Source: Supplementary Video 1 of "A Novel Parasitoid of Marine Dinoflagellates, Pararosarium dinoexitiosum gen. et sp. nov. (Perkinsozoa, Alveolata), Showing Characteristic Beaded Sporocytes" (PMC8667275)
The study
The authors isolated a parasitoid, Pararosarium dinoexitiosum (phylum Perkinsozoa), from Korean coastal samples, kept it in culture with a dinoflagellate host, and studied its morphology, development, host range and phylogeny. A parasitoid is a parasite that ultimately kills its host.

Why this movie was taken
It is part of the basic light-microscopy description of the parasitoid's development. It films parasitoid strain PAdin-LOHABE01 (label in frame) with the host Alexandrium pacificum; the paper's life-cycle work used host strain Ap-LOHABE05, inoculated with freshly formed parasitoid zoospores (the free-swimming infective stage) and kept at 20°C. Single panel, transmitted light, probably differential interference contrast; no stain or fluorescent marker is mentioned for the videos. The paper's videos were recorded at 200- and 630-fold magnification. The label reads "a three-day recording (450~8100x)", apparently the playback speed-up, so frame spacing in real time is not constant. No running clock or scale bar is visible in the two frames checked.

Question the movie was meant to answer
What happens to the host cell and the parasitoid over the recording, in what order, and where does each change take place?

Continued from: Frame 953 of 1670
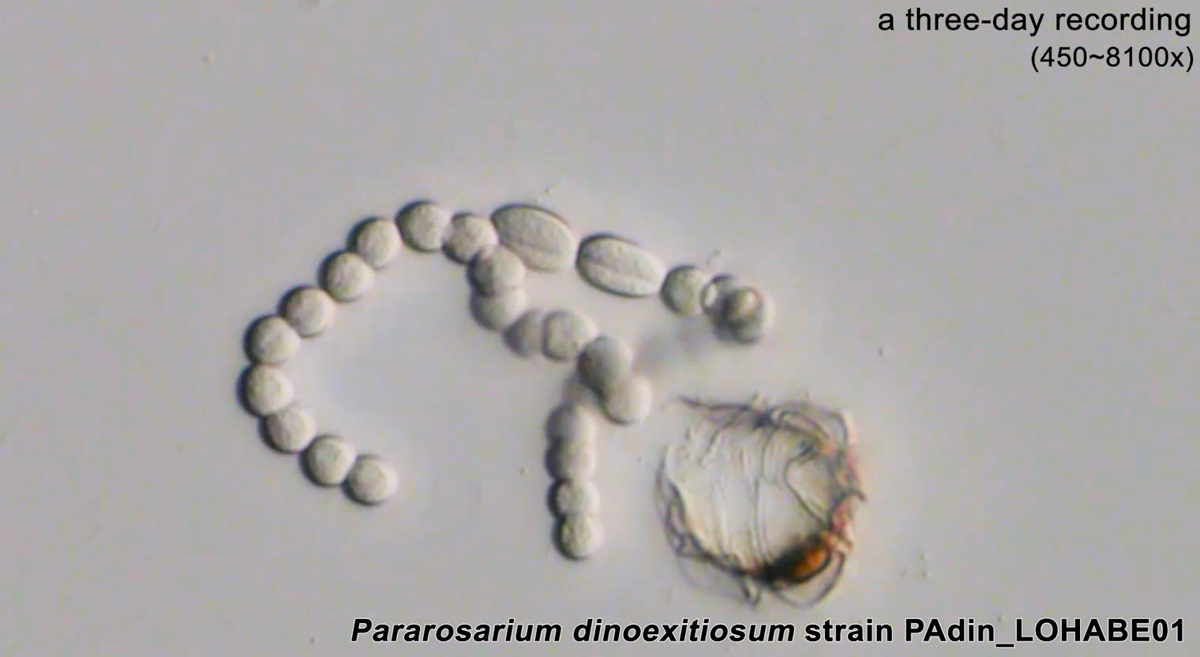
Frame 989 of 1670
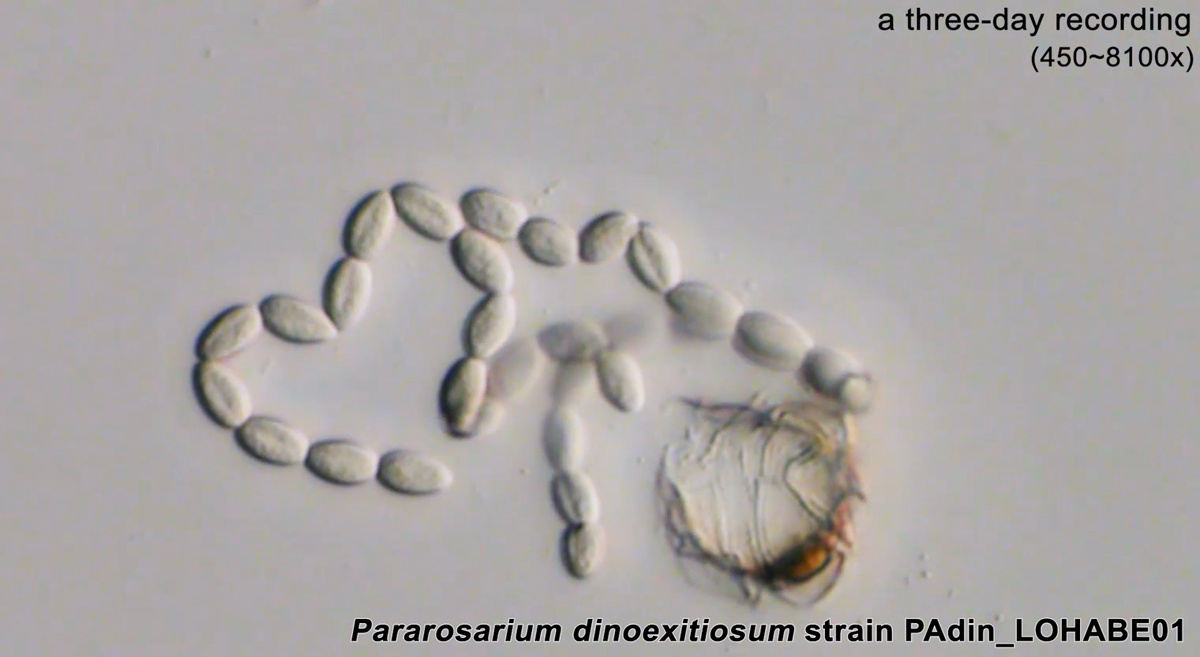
The parasitoid finishes its fourth fission round, reaching about thirty countable cells (consistent with thirty-two, as some overlap), and most prepare for a fifth. The two delayed lenses divide one after the other, each becoming two round beads, while the ten outer-arm cells then stretch from beads into pointed lenses with lengthwise grooves. The delayed lineage follows its own order: daughters of the lens that split first are pointed by the end, whereas the later pair remains rounder. This again favours a separate clock in each lineage, with delays passed on at division.

No outer-arm cell divides here; elongation alone lengthens the arm and buckles it inward into a zigzag. The tip contacts therefore seem to hold neighbours together while bending like hinges. The adhesive is not visible. The far arm also extends, carrying its end to the edge of the spent shell and partly separating its overlapping cells. No flagella or swimming cells are visible, so the chain is probably still dividing sporocytes rather than zoospores.

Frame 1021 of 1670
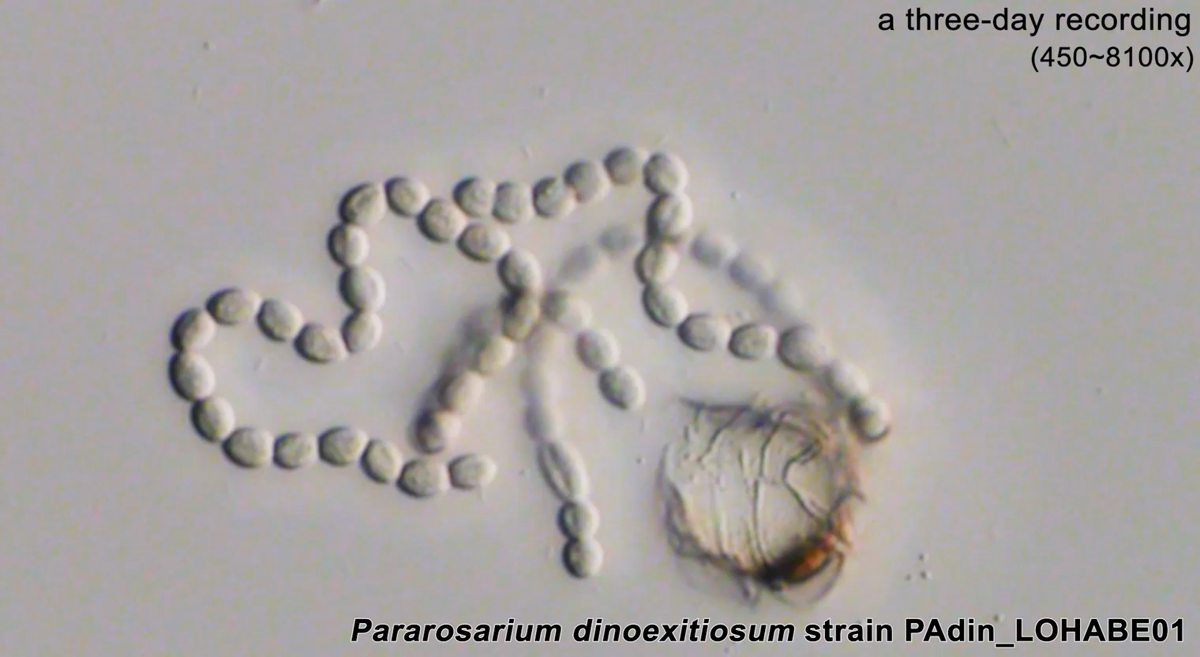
The parasitoid carries most of its chain through a fifth fission round, heading from about thirty-two cells toward sixty-four. Division begins in the free half of the outer arm and in the arm beside the spent shell, then spreads to the central cells; the outer arm's ten lenses become twenty smaller beads. The lineage delayed earlier lags again, and within it the more pointed pair splits before the rounder pair, as expected if delay is inherited.

Inheritance is not the whole story, though. One grooved lens at the apex divides well after its outer-arm neighbours, and another in the lower arm remains whole at the end, so new delays probably arise in each round.

Late in the interval the chain shifts while the shell stays fixed: the outer beads zigzag, and blurred beads appear across the centre. Bead elongation could cause this, as could early flagellar beating or focus; no flagella are resolved. About fifty cells can be distinguished.

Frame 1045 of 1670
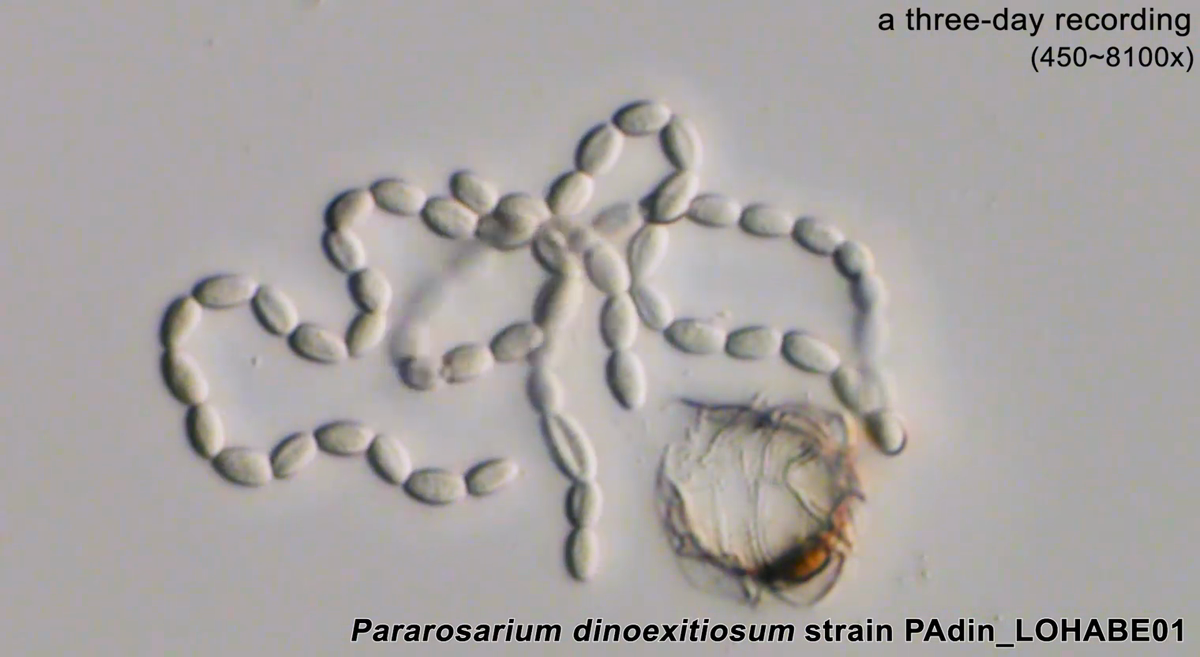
The parasitoid pauses between fission rounds: no new split can be identified, and its newest daughters instead stretch from round beads into ovals, many with pointed ends. In earlier rounds this shape preceded division, so most cells are probably preparing for a sixth round, though clear lengthwise grooves are still rare.

Elongation lengthens rows already crowded by their own folds, so they buckle. The apex rises gradually into a narrow loop, the arm beside the spent shell bows outward while its end stays near the shell, and an inner hairpin opens more abruptly late on. This supports elongation over flagellar beating as the cause of the earlier shift. The tip contacts flex but hold.

The delayed lens in the lower arm is still whole and plainly grooved, although the pair below it has already elongated. Because the groove precedes the transverse waist and is not itself the furrow, this cell has probably not begun to cleave; a lag can thus widen within a single round. No flagella are visible.

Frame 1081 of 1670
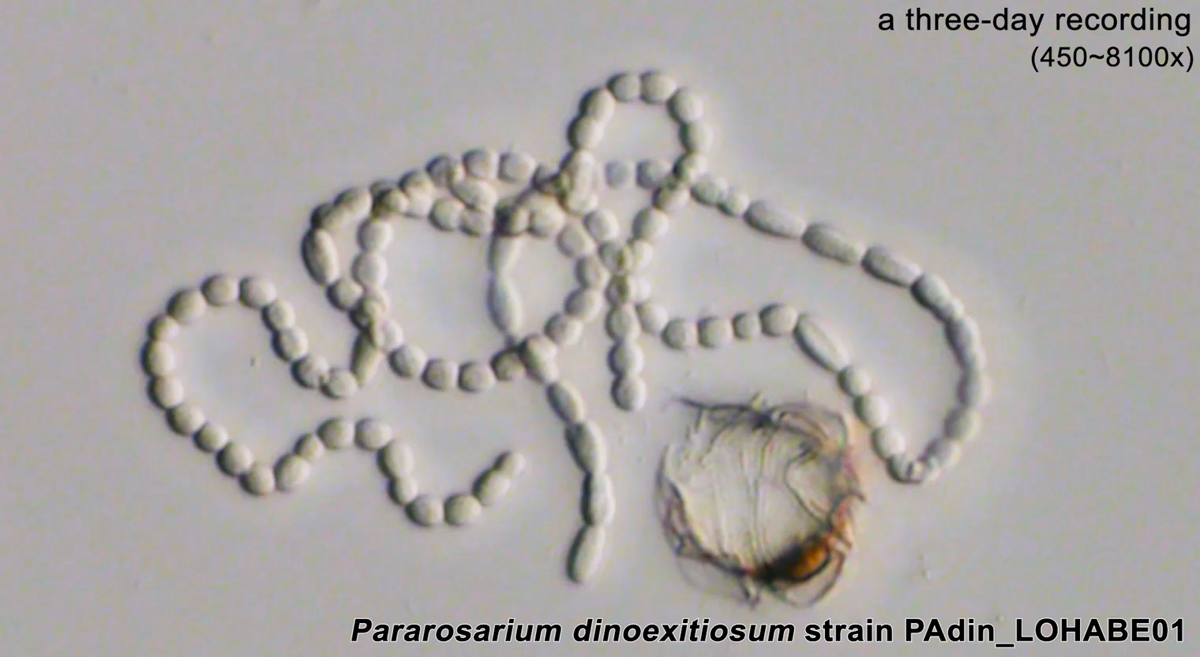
The parasitoid carries most of its colony through a sixth fission round, heading from about sixty-four cells toward 128, still outside the host and apparently without feeding. After a slow stretch, during which the arm beside the spent shell swings outward, splitting starts at scattered sites in the outer arm and beside the shell, then sweeps rapidly through most of the rows. About twelve outer-arm lenses become roughly twenty-four smaller beads. The inner hairpin first flexes into an open loop, and most of its cells then divide too.

The delayed lens in the lower arm finally splits early on, so its division was late rather than blocked. Its daughters and their neighbours are still undivided lenses at the end, again supporting inherited delay. A run of cells in the arm near the shell, one long cell in its lower part and part of the inner loop also lag, so timing now differs between patches of neighbours, probably close relatives.

The tip contacts hold through the folding. No flagella or free zoospores are visible; overlaps prevent a full count.

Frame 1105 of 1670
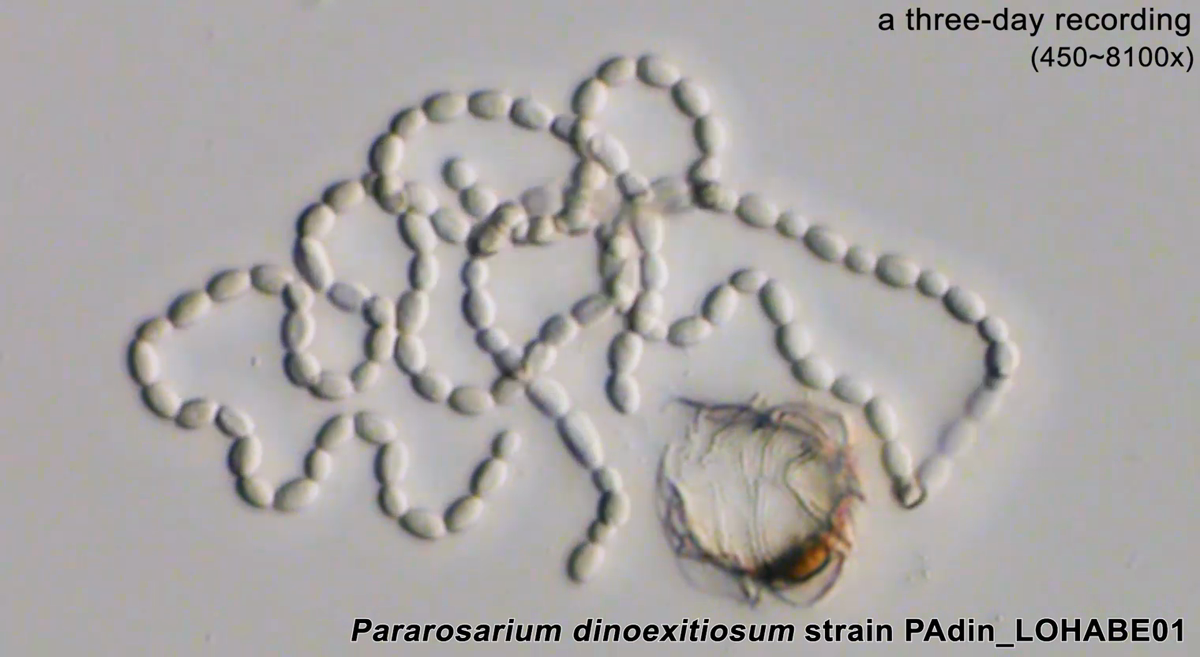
The parasitoid brings its sixth fission round close to completion, nearing 128 cells, as the laggards catch up. Early on, the undivided lenses in the arm beside the spent shell, including the long cell in its lower part, become rows of beads; those in the inner loop do the same. The end of the lower arm then divides, but two lenses just above it remain whole and are now the clearest delayed pair.

Fission is visibly unequal in part of the shell-side arm. Several adjacent lenses pinch off-centre, each giving a large and a small sister with roughly a twofold difference in outlined area, and always in the same order along the row. The alternation of big and small cells is thus set at division. The shared order suggests that neighbouring cells have a common polarity, which is a guess.

Cells that divided sooner have already stretched into ovals, so they are probably in the next growth-free cycle or starting to differentiate. Without clear grooves, a seventh round cannot be assumed. Elongation again widens the loops and deepens the folds of the outer arm.

Four free ends are visible, as expected of two unbranched strands lying across each other, one from each of the first two cells, although hidden folds could mislead. No flagella are visible.

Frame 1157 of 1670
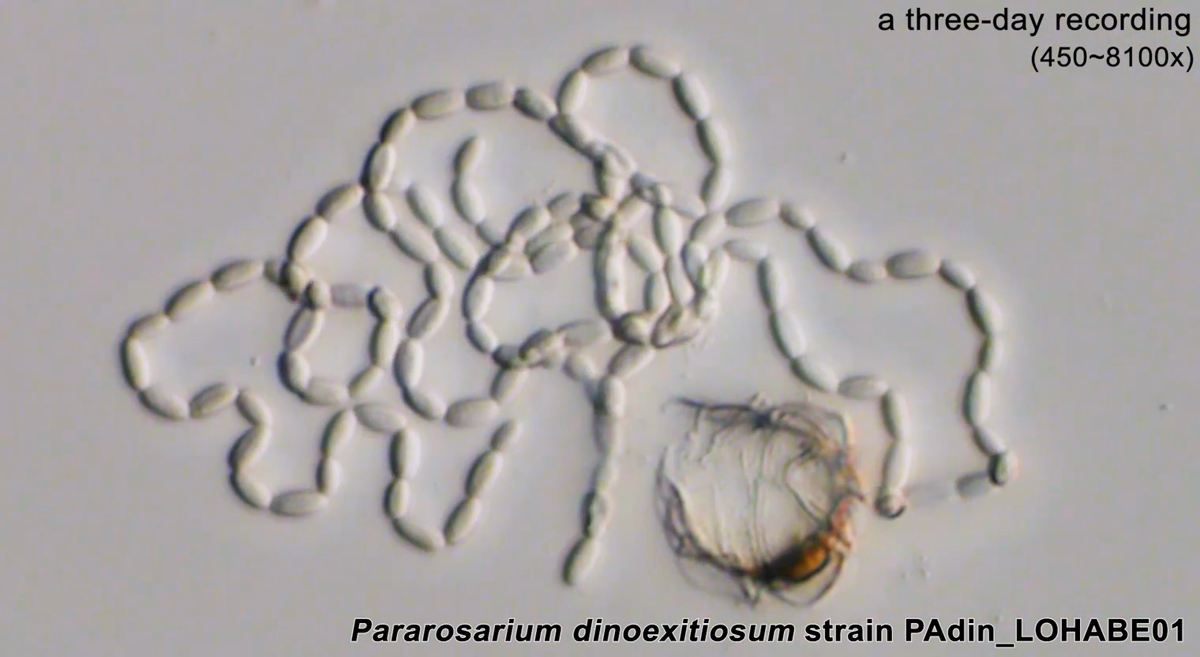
The parasitoid pauses again after its sixth fission round, and its daughters elongate rather than multiply. The folded outer arm farthest from the spent shell keeps about twenty cells throughout, while its ovals stretch into pointed lenses. A few show faint lengthwise grooves, the form that preceded earlier splits, so a seventh round now looks more likely than immediate differentiation into zoospores. One of the two delayed lenses in the lower arm divides partway through, into a smaller and a larger daughter; the other tilts and blurs, so it cannot be scored cleanly. The large and small sisters beside the shell keep their difference in size as they lengthen, so unequal fission has lasting effects.

Growing cell length continues to buckle the strands. The centre of the colony folds early and quickly into a basket of side-by-side strands that then persists, whereas the nearly straight arm beyond the shell bends more gradually into steps. Such a sudden fold probably releases compression stored by slow elongation. Tip contacts largely hold, although the short free strand now crosses the lower arm, making the connections harder to trace. No flagella or swimming cells are visible.

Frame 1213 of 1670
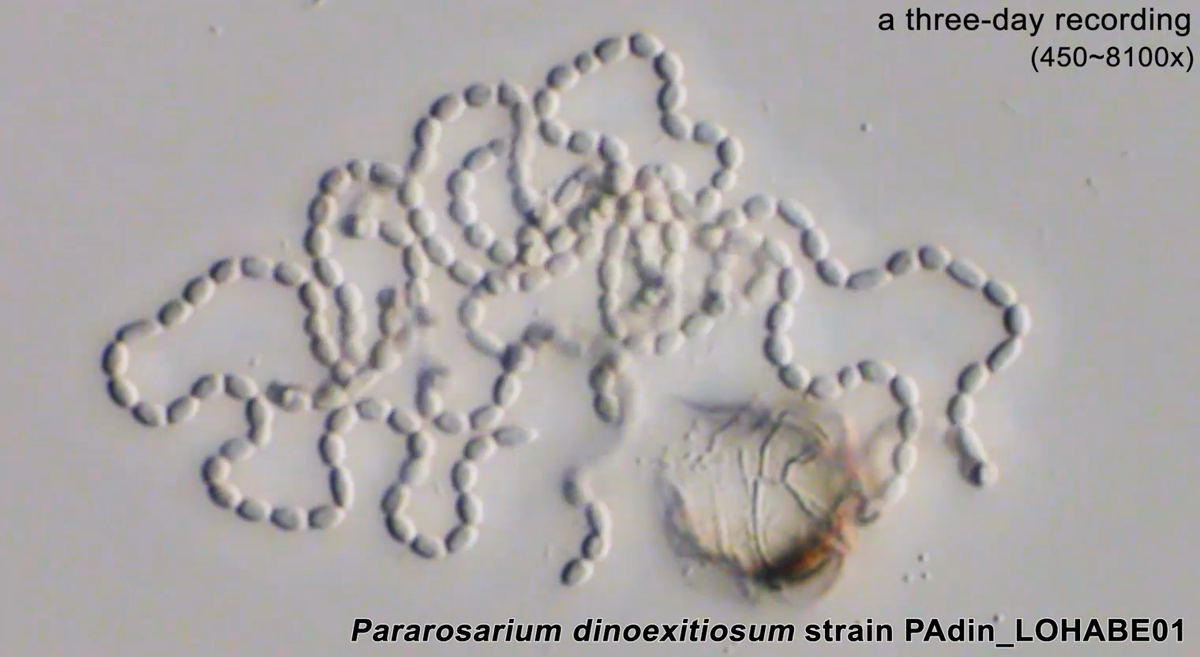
The parasitoid carries most of its colony through a seventh fission round, heading from about 128 cells toward 256, so the lengthening seen before was again preparation for division rather than differentiation. Splitting begins at scattered sites: the blurred cells bridging the two arms near the spent shell divide first or among the first, and the outer arm farthest from the shell soon follows, its roughly twenty lenses becoming about forty small beads. Most cells in the arms beside the shell and on the short free strand are still pointed then, and divide in turn. A few long cells remain, including the one at a free tip of the lower outer arm. That cell was already smaller than its neighbours when the round began, perhaps the lesser sister of an unequal fission, and it stays whole while they divide. The daughters are again smaller, consistent with cleavage without feeding.

Early dividers are already oval by the end, and their loops have folded into closer parallel strands. The bridging cells rise out of focus and disappear from view, leaving the outer arm with an apparent free end. A tip contact may have broken, although the focal shift could hide the link. No flagella or swimming cells are visible.

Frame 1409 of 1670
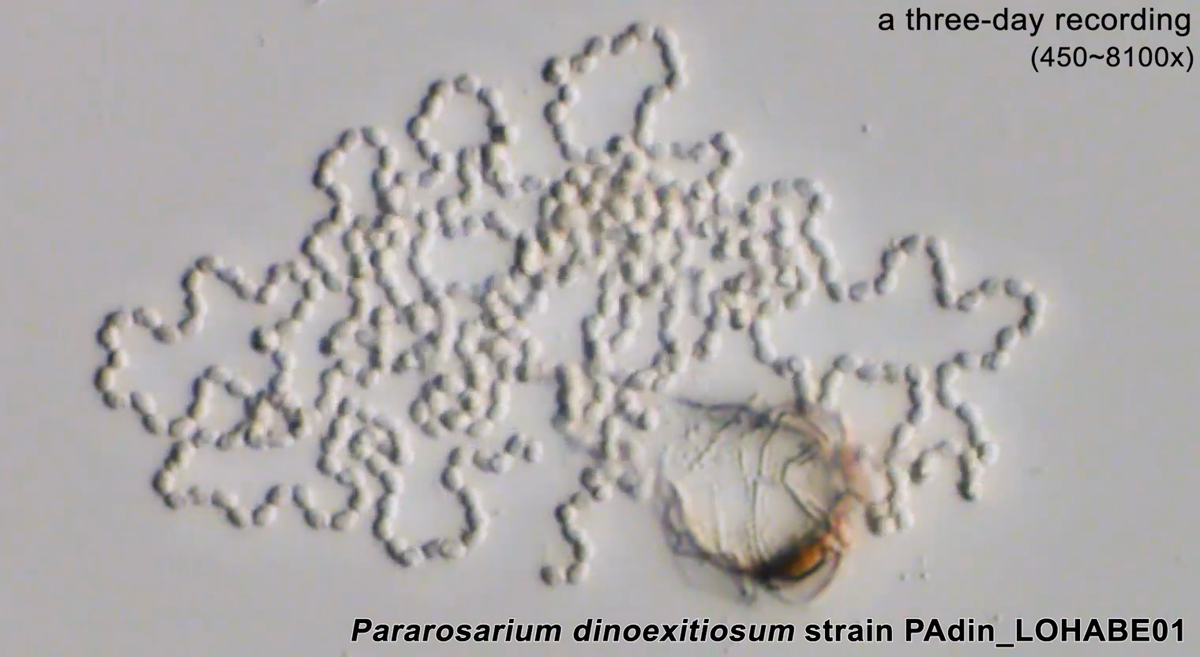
The parasitoid carries most of its colony through an eighth fission round, heading from about 256 cells toward 512 at most. Its ovals first stretch slowly into slender, pointed lenses, folding the loops further, then most split into short rows of small beads in one comparatively quick phase. The bridging cells beside the spent shell come back into focus as a folded run at the end of the arm, so its apparent free end was at least partly a focus effect.

The small terminal cell of the lower outer arm, left whole in the seventh round, divides only now, well before its neighbours' eighth fission. It is therefore a late seventh division rather than an early eighth. Its two daughters already resemble in size the beads its neighbours produce later, and they do not divide again in this interval. A small cell thus seems to stop one round sooner, which suggests that cell size helps set the number of divisions. The other daughters are again smaller, consistent with cleavage without feeding.

The beads then lose their regular alignment. Smooth loops kink into tight zigzags, and many cells look angular or offset. In a clear outer loop, fifteen beads remain fifteen, so this is a change of shape there rather than a ninth round; it may mark the start of differentiation. No flagella are resolved. Small apparent gaps suggest that some tip contacts are weakening, although tilt could hide links. The colony still holds together overall, and no cell visibly swims away.

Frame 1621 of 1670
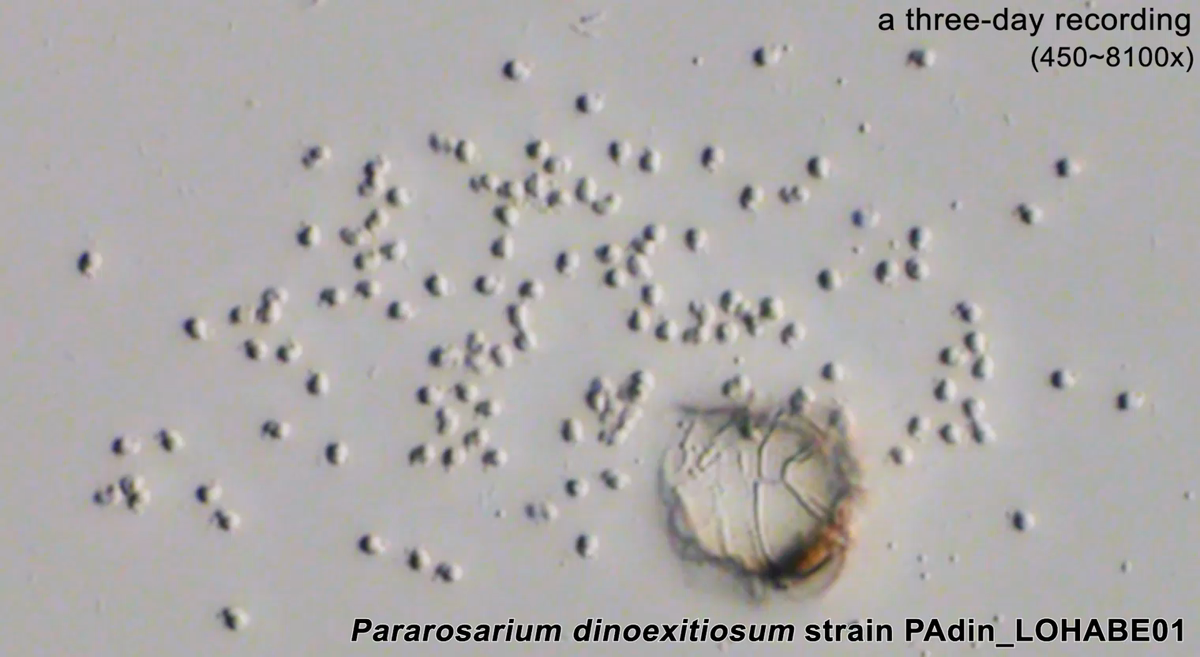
The parasitoid switches from multiplying to dispersing: the chain comes apart and most of its cells leave, probably as swimming zoospores. Gaps open first in the outer loop beyond the spent shell, then throughout the chain, leaving short rows, then pairs, clusters and single rounded cells. Tip contacts that survived every earlier fold now fail almost everywhere, which suggests that adhesion is lost as the cells mature rather than broken by buckling.

Of the several hundred cells, only about 120–130 remain in view. They are scattered around the chain's former position while the shell stays fixed, so individual departures fit better than a current sweeping the group away. Flagella are not resolved, and swimming would be too fast to follow at this playback rate, so motility is inferred. The remaining cells are not clearly smaller, which favours differentiation over a full ninth round. Departure is staggered, perhaps reflecting the lineages' unequal timing. The residue stays in the shell.

